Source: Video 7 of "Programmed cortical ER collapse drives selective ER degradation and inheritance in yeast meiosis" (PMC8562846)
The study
The authors film living diploid budding yeast (Saccharomyces cerevisiae, SK1 strain) going through meiosis and spore formation in sporulation medium, and ask how the ER is arranged and passed on to the gametes (spores). Part of the ER, the cortical ER, lies against the plasma membrane and is held there by tether proteins.

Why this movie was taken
It is one of a set in which each ER-plasma membrane tether is tagged and followed in turn. Here the tether is Ist2, an integral ER membrane protein, in wild-type cells. Green is GFP-Ist2, tagged at its own gene; magenta is Htb1-mCherry, a histone marking chromatin. Single panel, widefield (epifluorescence) microscopy, deconvolved, at 30°C. One image every 10 min for 16 h; the clock is printed as hr:min. Scale bar 2 µm. Several cells are in view; the paper figures one of them. The movie's projection is not stated.

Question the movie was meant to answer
Where is Ist2 in the cell as meiosis proceeds, and does its location, pattern or amount change over time?

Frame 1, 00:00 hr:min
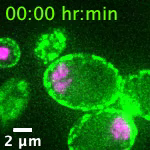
Ist2 is holding the cortical ER against the plasma membrane, and the central cell has not yet divided its nucleus. From other work, Ist2 sits in the ER membrane by its transmembrane domains, while a sorting signal at the end of its cytosolic tail binds phosphoinositides of the plasma membrane (PMC3392263). Together with the tricalbins and the VAP proteins Scs2 and Scs22, it keeps the two membranes closely apposed. A meiotic yeast cell divides its nucleus twice and packages the four products into spores built inside the mother cell. Cortical ER must therefore be released and passed on, or left behind, and the movie asks whether Ist2 stays at the cortex, moves or disappears.

In the central cell, GFP-Ist2 forms a nearly continuous peripheral rim: about nine tenths of the outline away from the two touching neighbours is bright, broken only by a few short gaps along the upper edge. No comparable rim surrounds the chromatin, so little Ist2 is in the nuclear envelope. The patchwork on the small cell above is probably the same cortical ER seen face-on. Htb1 marks one broad, lobed, uneven chromatin mass at one end of the cell, consistent with prophase I, though histone signal alone cannot stage it. The neighbour at the left edge has much more compact, brighter chromatin, so the cells may not be synchronous.

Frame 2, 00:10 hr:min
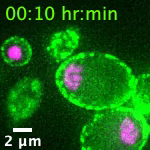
Ist2 keeps the cortical ER tethered through this interval, while the chromatin of the central cell rearranges inside an undivided nucleus. Once the whole-field shift is discounted, the larger GFP-Ist2 segments and the wide gap along the cell's upper edge keep nearly the same places. Tethered patches therefore seem to persist for at least ten minutes, with only minor remodelling between them, and there is no sign of release or loss.

The Htb1-marked chromatin stays at the same end of the cell but goes from a deeply cleft mass to a fuller oval with dimmer regions inside. In other studies of yeast prophase I, telomeres coupled through the nuclear envelope to actin cables pull chromosomes around within minutes. That would fit, although nuclear rotation or a small focus change could look similar.

The neighbour with compact chromatin, now fully in view, is only about 3 µm wide, so it may not be in meiosis at all, rather than simply out of step.

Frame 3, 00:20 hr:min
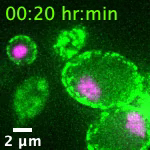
The nucleus of the central cell has moved while Ist2 stays mostly at the cortex. Once the whole-field shift is discounted, the Htb1-marked chromatin has travelled roughly 2 µm from the end of the cell along one side, becoming a tilted, more even oval. It is still one mass, so no division has begun. Prophase chromosome movements driven by actin could displace the nucleus like this, but the cell may also have rolled.

The GFP-Ist2 rim now looks thinner and more beaded, and short strands lie just inside it at the end the nucleus left. These could be ER peeling inward, but a tilted or refocused cell would show tethered patches face-on in the same place, which I think is likelier this early. The altered segments also mean the patch persistence seen over the previous interval does not clearly extend to this one. Overall Ist2 signal remains strong, with no evident loss.

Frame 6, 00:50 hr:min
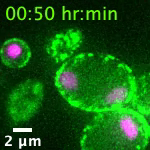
The central cell has gone through anaphase I, and its tethered ER has stayed at the cortex. The Htb1 mass was still one compact oval at 00:30, stretched into a bar about 4.5 µm long by 00:40, and is now two dimmer masses about 5 µm apart near opposite ends. With no bud, and both sets inside one cell, this fits meiosis I. In yeast the spindle elongates within an intact nuclear envelope, so two chromatin masses need not mean two separate nuclei.

GFP-Ist2 still forms bright patches and gaps around the periphery, with no obvious rim around either chromatin mass. The first division therefore does not require wholesale release of Ist2-marked ER. The inner strands seen at 00:20 have disappeared, which favours a face-on view over progressive peeling.

With division following so soon, the earlier nuclear movement may reflect prophase exit or spindle positioning rather than actin-driven prophase motion. The lower neighbour's chromatin has become smaller and brighter but remains undivided, so it lags behind.

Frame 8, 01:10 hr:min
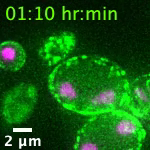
The central cell now appears to be between its two divisions, while the lower neighbour has gone through anaphase I. The central cell's Htb1 masses have drifted inward from about 5 µm apart to about 4 µm without dividing again. This fits disassembly of the anaphase I spindle, which removes the force holding the two sets apart before the meiosis II spindles assemble, though rotation in depth could also shorten the distance. The neighbour's compact mass was a bar at 01:00 and is two masses at 01:10, about 20 minutes behind the central cell, so its compact chromatin at 00:50 was probably metaphase I.

Both cells keep GFP-Ist2 in bright peripheral patches, so a second cell now supports the view that cortical ER stays largely tethered through the first division. The central cell's rim is nevertheless weakening in one place: toward the end near the right-hand neighbour it drops by about a quarter and breaks into separate patches, some just inside the outline, while the band facing the lower neighbour stays as bright as before. Selective loss of contacts there is likelier than bleaching, which would dim both, although some patches may be seen face-on.

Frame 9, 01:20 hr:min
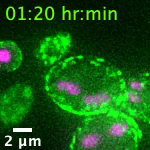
The central cell is entering anaphase II. Each of its two Htb1 masses has stretched within ten minutes into a bar nearly 3 µm long, and the one farther from the right-hand neighbour is already two-lobed. Two separate bars fit two meiosis II spindles pulling sister chromatids apart, which supports reading the previous pause as the gap between divisions. The lower neighbour's masses have moved closer together without elongating, repeating the central cell's inward drift and making spindle disassembly likelier than a chance rotation. The right-hand neighbour's bar has become two masses, but too little of that cell is in view to tell which division this is.

Most Ist2 remains cortical as meiosis II begins, including the long band facing the lower neighbour. At the central cell's far end, however, a thick, nearly continuous stretch has become a thinner rim with separate patches, and small patches lie just inside the outline nearby. Tethered ER may be starting to break up or withdraw there, though a focus change could contribute.

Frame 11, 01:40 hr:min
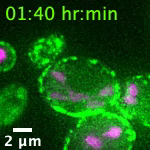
The central cell is carrying out anaphase II while its Ist2 becomes concentrated in fewer stretches of the plasma membrane. At 01:30 each Htb1 bar had a thicker middle and thin extensions. By 01:40 the chromatin is spread across the cell as about five dim patches, two of them joined in a streak. Four sets are expected, so one is probably still stretched or trailing, and segregation may not be complete.

GFP-Ist2 keeps the thick band facing the lower neighbour, but only a little over half of the outline away from the neighbours is still clearly bright. The stretch between that band and the far end dims to a gap at 01:30 and recovers only partly by 01:40, and the far-end rim stays thinner and beaded. Local release of tethered ER would produce this. Few inner strands accompany it, so ER that lets go probably does not keep Ist2 concentrated on it, or is too faint to see.

The lower neighbour still has two undivided masses, one now tapered, perhaps nearing anaphase II. The right-hand neighbour's two masses overlapped and now abut, so rotation or post-anaphase I drift is likely.

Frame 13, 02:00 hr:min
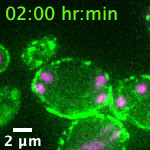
The central cell has finished segregating its chromatin in meiosis II, with much of its Ist2 still at the cortex but gathered into a few stretches. By 01:50 two Htb1 masses lie at each end, with only a faint remnant between. By 02:00 that remnant is gone and the four masses are compact and brighter, consistent with the stretched fifth patch at 01:40 being trailing chromatin. In other studies, prospore membranes grow from the spindle poles around such products, but nothing here labels them.

GFP-Ist2 keeps the thick band facing the lower neighbour and strengthens at the far end, close against the two nuclei, probably because segregation brought them to the cortex. A thin, patchy rim spans the stretch between these two bands, well below their brightness, so contacts there are sparse rather than absent. The upper rim toward the right-hand neighbour keeps fading, so contacts are being lost along the free cortex while strong ones persist.

The lower neighbour's chromatin has become an elongated mass plus two dim patches, indicating anaphase II. The right-hand neighbour's two masses are now well apart, but its stage remains uncertain.

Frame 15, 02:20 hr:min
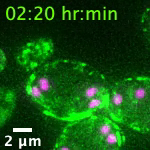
The central cell has now exited meiosis II and goes on losing Ist2 from its free cortex, while its strongest contacts stay. Its four Htb1 masses remain compact, but the pair nearer the right-hand neighbour closes from about 1.8 to 1.2 µm and retreats from that end, while the far-end pair closes slightly. This fits meiosis II spindle disassembly, as after meiosis I, though some rotation may contribute. Spores may be forming, but no prospore membrane is labelled.

The thick GFP-Ist2 band facing the lower neighbour persists. At the end facing the right-hand neighbour, the narrow strip broadens by 02:10 into a block reaching toward the retreating nuclei: either tethered ER seen face-on, or ER drawing inward. The upper rim fades by about a quarter and less than half of the free outline now carries clear Ist2, with small patches just inside it in both later frames. The small non-meiotic cell above barely dims over the same interval, so bleaching does not explain this; partial release of tethered ER probably does. It is not wholesale, because the bands remain.

The lower neighbour now has compact masses, two together at one end and one partly in view, so it too has probably completed anaphase II with its rim largely retained.

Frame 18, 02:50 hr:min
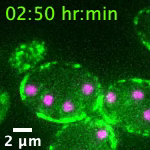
The central cell is arranging its four meiotic products for packaging, while Ist2 stays with the mother cell's cortex. By 02:30 the two pairs of Htb1 masses have opened into an arc, with neighbours about 2 µm apart. They then largely hold that order and become rounder. Spore membranes enclosing and spacing separate nuclei would fit, but none is labelled.

GFP-Ist2 shows no comparable shell around any nucleus. At the far end it consolidates into a smooth crescent, while the thin rim linking this to the band facing the lower neighbour fades. The ER block near the right-hand neighbour narrows back to a cortical strip, arguing against the sustained inward withdrawal I considered at 02:20. Ist2-rich contacts thus outlast meiosis II, and weaker stretches may be lost. Ist2-poor ER could already have left the cortex unseen.

The right-hand neighbour now shows a third mass, so it has probably reached meiosis II's products as well.

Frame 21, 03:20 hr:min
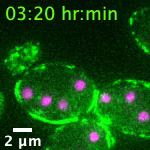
The central cell is in a steady post-meiotic phase: its four products keep their positions while most visible Ist2 remains at the mother cell's periphery. The Htb1 masses hold the same arc, and only the middle two move noticeably closer, from about 2.2 to 1.7 µm, by 03:00. Stable spacing fits nuclei held in separate compartments, though spore membranes are still unseen.

The thick GFP-Ist2 band facing the lower neighbour persists, as do the upper-rim patches. The far-end crescent is somewhat shorter from 03:10, and diffuse signal appears just inside one end of the thick band. Both could be modest local remodelling, or a tilted view of the cortex. No shell forms around a nucleus, so there is no sign that Ist2-marked ER is being transferred wholesale to the gametes.

The ER block near the right-hand neighbour now resolves into a fork, suggesting that part of its earlier breadth came from both cells' adjoining cortices.

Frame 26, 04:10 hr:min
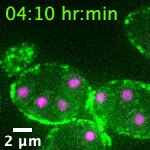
The central cell is keeping its four products separate while Ist2 continues to hold ER at the mother's cortex, more than two hours after chromatin segregation ended. The Htb1 masses keep their order, and the middle pair returns from about 1.8 to 2.2 µm. The closer spacing I noted by 03:00 was therefore reversible jostling or rotation, not progressive packing.

The GFP-Ist2 band facing the lower neighbour thins gradually but keeps its place, and the far-end crescent shortens from about 2.3 to 1.8 µm. This could reflect slow loss of contacts or protein, though bleaching and tilt could contribute. The diffuse signal beside the band at 03:20 vanishes within ten minutes, so it was not the start of withdrawal.

Ist2 forms no distinct shell around any nucleus. Material outside spores is, in other studies, destroyed when the mother's vacuole lyses. Cortical Ist2 would probably share that fate, but its persistence gives no sign of such destruction yet.

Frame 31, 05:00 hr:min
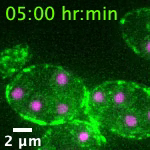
One of the central cell's gametes is shifting position and beginning to gain a faint Ist2 outline, while most Ist2 stays on the mother's cortex. The four Htb1 masses keep their order. The nucleus nearest the lower neighbour's band moves away from both of its neighbours, from about 2.3 to 2.8 µm on one side and from 2.6 to 3.2 µm on the other. The two outermost nuclei meanwhile come closer, from about 5.4 to 5.0 µm. This is rearrangement of the arc rather than general spreading, as expected if spores are jostling within the mother, although slow rotation could contribute.

By 05:00 GFP-Ist2 rises slightly in a ring about 1.3 µm out from that same nucleus, well beyond the chromatin. It is faint and could be no more than local haze, but its radius suits ER near a spore's edge better than the nuclear envelope.

The far-end crescent becomes thinner, and the band facing the lower neighbour, unbroken at 04:50, has a narrow gap by 05:00. That could be local reshuffling or the start of detachment. The mother's rim shows no collapse.

As the field drifts, a fourth mass appears in the right-hand neighbour, supporting my inference that it has completed meiosis II. It too retains a patchy cortical rim.

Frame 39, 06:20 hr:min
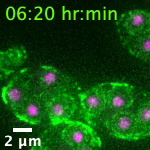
The gametes are now becoming distinct Ist2-marked compartments, while the mother's cortex goes on losing contacts piece by piece. By 05:10–05:20 GFP-Ist2 forms a patchy contour 2.5–3 µm across around the central cell's nucleus nearest the lower band. The lower neighbour shows a similar contour by 05:50, and the right-hand neighbour's nuclei gain separate outlines from about 05:30. These are much wider than the chromatin, so they fit ER at the spore periphery rather than the nuclear envelope. The Ist2 may be newly made or carried in on inherited ER; I see no patches moving inward, but the movie cannot separate the two.

The gap that appeared at 05:00 in the band facing the lower neighbour widens steadily to about 1 µm, so contacts there are detaching and not merely reshuffling. The strip facing the right-hand neighbour becomes thinner and more beaded, with a beaded arc still joining it to the upper rim. The far-end crescent and the two parts of the lower band persist.

Dark gaps separate some compartments. The mother's vacuole probably fills them: in another movie from this study, a vacuole-membrane marker surrounds the spores and stays intact while Ist2 is still on the mother's rim. The mother has therefore probably not lysed yet.

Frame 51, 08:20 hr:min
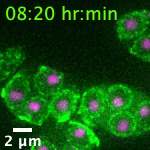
The gametes now carry their own cortical Ist2, and the first mother cell loses its tethered ER abruptly. In the central cell, all four nuclei lie inside separate patchy GFP-Ist2 outlines nearly 3 µm wide, mostly visible by 06:50, with the upper one clearest by 07:20–07:40. Each spore has therefore built ER-plasma membrane contacts of its own while the mother's still exist, whether from newly made Ist2, inherited ER, or both.

The right-hand neighbour keeps its long upper and lower rims until 07:50 and has lost them by 08:00. In that same ten minutes the dark space between its spores roughly doubles in GFP signal. Vacuolar lysis would do both: in other studies it releases proteases that destroy what lies outside the spores (PMC6711709), and in another movie from this study maternal Ist2 disappears in the same frame as the vacuole membrane loses its outline. No vacuole is labelled here.

The central cell has not reached this step. Its faint beaded arc between the upper and right spores fades by about 07:20 and its outline indents between spores, but the dark spaces, the far-end crescent and the bright patch under the right spore persist. Its earlier losses therefore look like gradual detachment. The lower neighbour also keeps its thick rim.

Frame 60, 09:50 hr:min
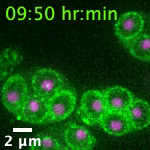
The remaining mother cells now clear their Ist2-marked cortex one after another, each within about ten to twenty minutes, and leave every gamete with its own Ist2 rim. In the central cell, the crescent, beads and bright remnant beside the right-hand spore last until 09:10. At 09:20 nearly all are gone and GFP has filled the previously dark space between the left and upper spores, leaving one small spot nearby. In the upper-right cell the gap between spores fills by about 09:30. The lower neighbour's thick band collapses at 09:40 and only a few spots remain at 09:50. Loss of rim together with filling of the spaces repeats what the right-hand neighbour did at 08:00 and fits vacuolar lysis, although no vacuole is labelled. The spores keep smooth, fairly continuous outlines, so destruction spares them.

The right-hand neighbour then takes a second, separate step. At 09:50 its spores pack together, the upper and right nuclei going from about 3 to 2.3 µm apart in one interval, and the signal between them doubles. Collapse of the mother's remains around the spores would squeeze leftover GFP into the spaces and explain both. This comes almost two hours after its rim was lost.

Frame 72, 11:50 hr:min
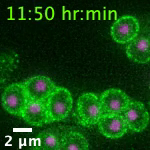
The central cell's spores settle into a tight tetrad and keep their own Ist2-tethered ER as what is left of the mother shrinks around them. Between 10:10 and 10:20 its left and upper nuclei jump from about 4.3 to 3.4 µm apart, and the space between those spores closes and nearly doubles in signal. This repeats the right-hand neighbour's step at 09:50 and follows the central cell's own rim loss by about an hour. Collapse of the emptied mother around its spores is therefore the likeliest cause, though no wall or membrane is labelled. In the upper-right cell, maternal haze bridging two spores goes by about 10:50, leaving separate GFP-Ist2 rims, one sharp and nearly continuous, while a dim halo remains beside them. As before, the rims lie well outside the Htb1 chromatin, consistent with cortical ER.

Diffuse signal between the central cell's spores persists and looks stronger from 11:20. It may be overlapping spore rims in better focus, or debris squeezed between the spores. GFP resists vacuolar proteases better than most proteins (PMC6711709), so the tag could outlast Ist2 itself. The right-hand neighbour's equivalent fluctuates but ends weaker.

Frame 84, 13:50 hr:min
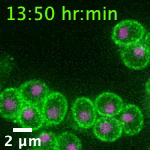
The spores keep their own Ist2-tethered cortical ER for two more hours, while the two slower mother cells collapse around theirs. The lower neighbour's faint halo outside its spores is present at 12:10 and gone by 12:20, leaving sharper spore outlines. The upper-right cell follows between 12:40 and 12:50: its dim surrounding halo vanishes, the junction between its two spores brightens and the upper spore's outline turns oval. Their nuclei remain about 2.5 µm apart, so the spores may also roll, but loss of the halo in the same interval makes collapse of the mother's remains the likelier driver. Both steps repeat the sudden packing seen earlier in the right-hand neighbour and the central cell, here more than two hours after rim loss.

In the right-hand neighbour, the beaded fringe outside the left spore flickers in and out of view and is faint at 13:50, when all four spores have well-defined rims. Focus contributes to that, so slow breakdown is only a possibility. In the central cell, signal at the centre of the tetrad stays about twice that inside the spores, with no steady decline. Overlapping rims and trapped maternal GFP could both account for it. Htb1 stays compact, with no Ist2 shell around it.

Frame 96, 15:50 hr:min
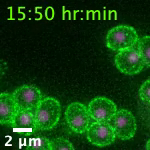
The spores have reached a stable end state, each keeping its own Ist2-tethered cortical ER, and nothing suggests that these contacts are being dismantled. GFP-Ist2 still outlines every spore as a fine, beaded rim well outside the single compact Htb1 mass. The right-hand neighbour's four nuclei hold nearly the same spacing, as expected for spores now settled behind walls, which are unlabelled here. Field drift brings a third spore of the upper-right cell into view, so the "pair" I described was part of a larger set.

In the central cell, the lower and right-hand nuclei come closer, from about 2.6 to 1.9 µm, mostly after 15:00. Slight rolling of the spores is likelier than active movement. Signal between its spores fluctuates without clearing, so I still cannot separate overlapping rims from residual maternal material. Htb1 dims gradually in most spores, probably through bleaching.

No further clearance or packing occurs in any group, so the sequence of maternal loss followed by collapse around the spores appears finished. Whether the Ist2 now at the spores' cortex was made there or came in with inherited ER cannot be read from these frames.

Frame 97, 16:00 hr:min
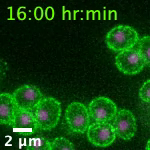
The spores remain in their end state, with Ist2 at their own cortex and no sign of release, new maternal clearance or nuclear division. Every spore in clear view keeps a beaded GFP-Ist2 outline well outside one compact Htb1 mass. The individual beads do not match well between the two frames, so contacts within each rim may still be remodelling, although a slight focus change and the fineness of the beads could explain this equally well.

In the right-hand neighbour, the right spore's nucleus shifts by about 0.4 µm and the lower one by less, while their rims barely move. That is probably small nuclear jostling or slight rolling, and it does not indicate a new step. An inner arc in the uppermost spore of the upper-right cell is more likely cortical ER seen obliquely than ER peeling inward, because the outer rim stays complete.

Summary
Ist2 links ER to the plasma membrane, so its position reports tethered cortical ER, not the whole ER. At 00:00 the central cell had one undivided Htb1 mass and a nearly continuous GFP-Ist2 rim. Anaphase I occurred by 00:40–00:50, anaphase II began by 01:20, and four compact products were present by 02:00.

Ist2 stayed at the mother's cortex through both divisions but in progressively fewer places. Bright Ist2 covered about 90% of the outline away from the neighbours at 00:00, about 60% at 01:10 and a little over 40% by 03:20, while a few bands stayed strong. A non-meiotic cell dimmed much less patchily, so bleaching alone does not explain the gaps.

From about 05:10, Ist2 outlines 2.5–3 µm across appeared around gamete nuclei, therefore probably at the spore periphery. Each mother then lost most of its remaining rim within about ten to twenty minutes: the right-hand neighbour by 08:00, the central cell by 09:20, the lower neighbour by about 09:50. GFP filled the spaces between spores in the same interval in the first two, as expected from vacuolar lysis. One to three hours later each group packed together abruptly (right-hand neighbour 09:50, central 10:20, lower 12:20, upper-right 12:50). The spores kept their rims to 16:00.

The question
Ist2 is mainly at the mother's cortex through meiosis I and II (00:00, 01:20), becomes concentrated in fewer bands (03:20), coexists at mother and spore cortex (06:50–07:50), and ends at the spores' cortex alone (16:00). I saw no wholesale release of Ist2 and no distinct Ist2 rim close around the chromatin.

Location and pattern are answered clearly, apart from ambiguities of tilt and focus. Amount is answered only partly: local maternal loss and spore gain are evident, but bleaching and saturated bands prevent judging total protein. This movie cannot show whether spore Ist2 is new or inherited, nor where ER lacking Ist2 goes. Another movie from this study, with a luminal ER marker beside GFP-Ist2, shows much of the ER leaving the cortex while Ist2 patches remain there.

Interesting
1. Maternal Ist2 coarsens from a nearly continuous rim into a few long bands, mostly between 00:50 and 02:30. Strongly tethered ER may stay behind while weaker contacts let go. I am fairly sure of the change but not of the cause. Following Ist2 with a general ER marker in three dimensions, with and without other tethers, would test this.

2. Spore rims appear about three hours after chromatin segregation, while the mother's contacts still exist. New membranes may initially lack lipids that bind Ist2, or Ist2 synthesis may be late. Fainter early rims could be missed. A prospore membrane marker, a PI(4,5)P2 sensor and photoconvertible Ist2 would test this.

3. Maternal loss has two tempos: slow local detachment over hours, then near-total disappearance at a different time in each mother, followed by sudden packing of the spores. In another movie from this study, final Ist2 loss coincides with breakdown of the vacuole membrane, and in other work excluded material is cleared at vacuolar lysis (PMC6711709). I am confident of the timing, less of the cause of packing. A vacuole marker, a wall stain and protease-deficient (pep4) cells could separate lysis from collapse.

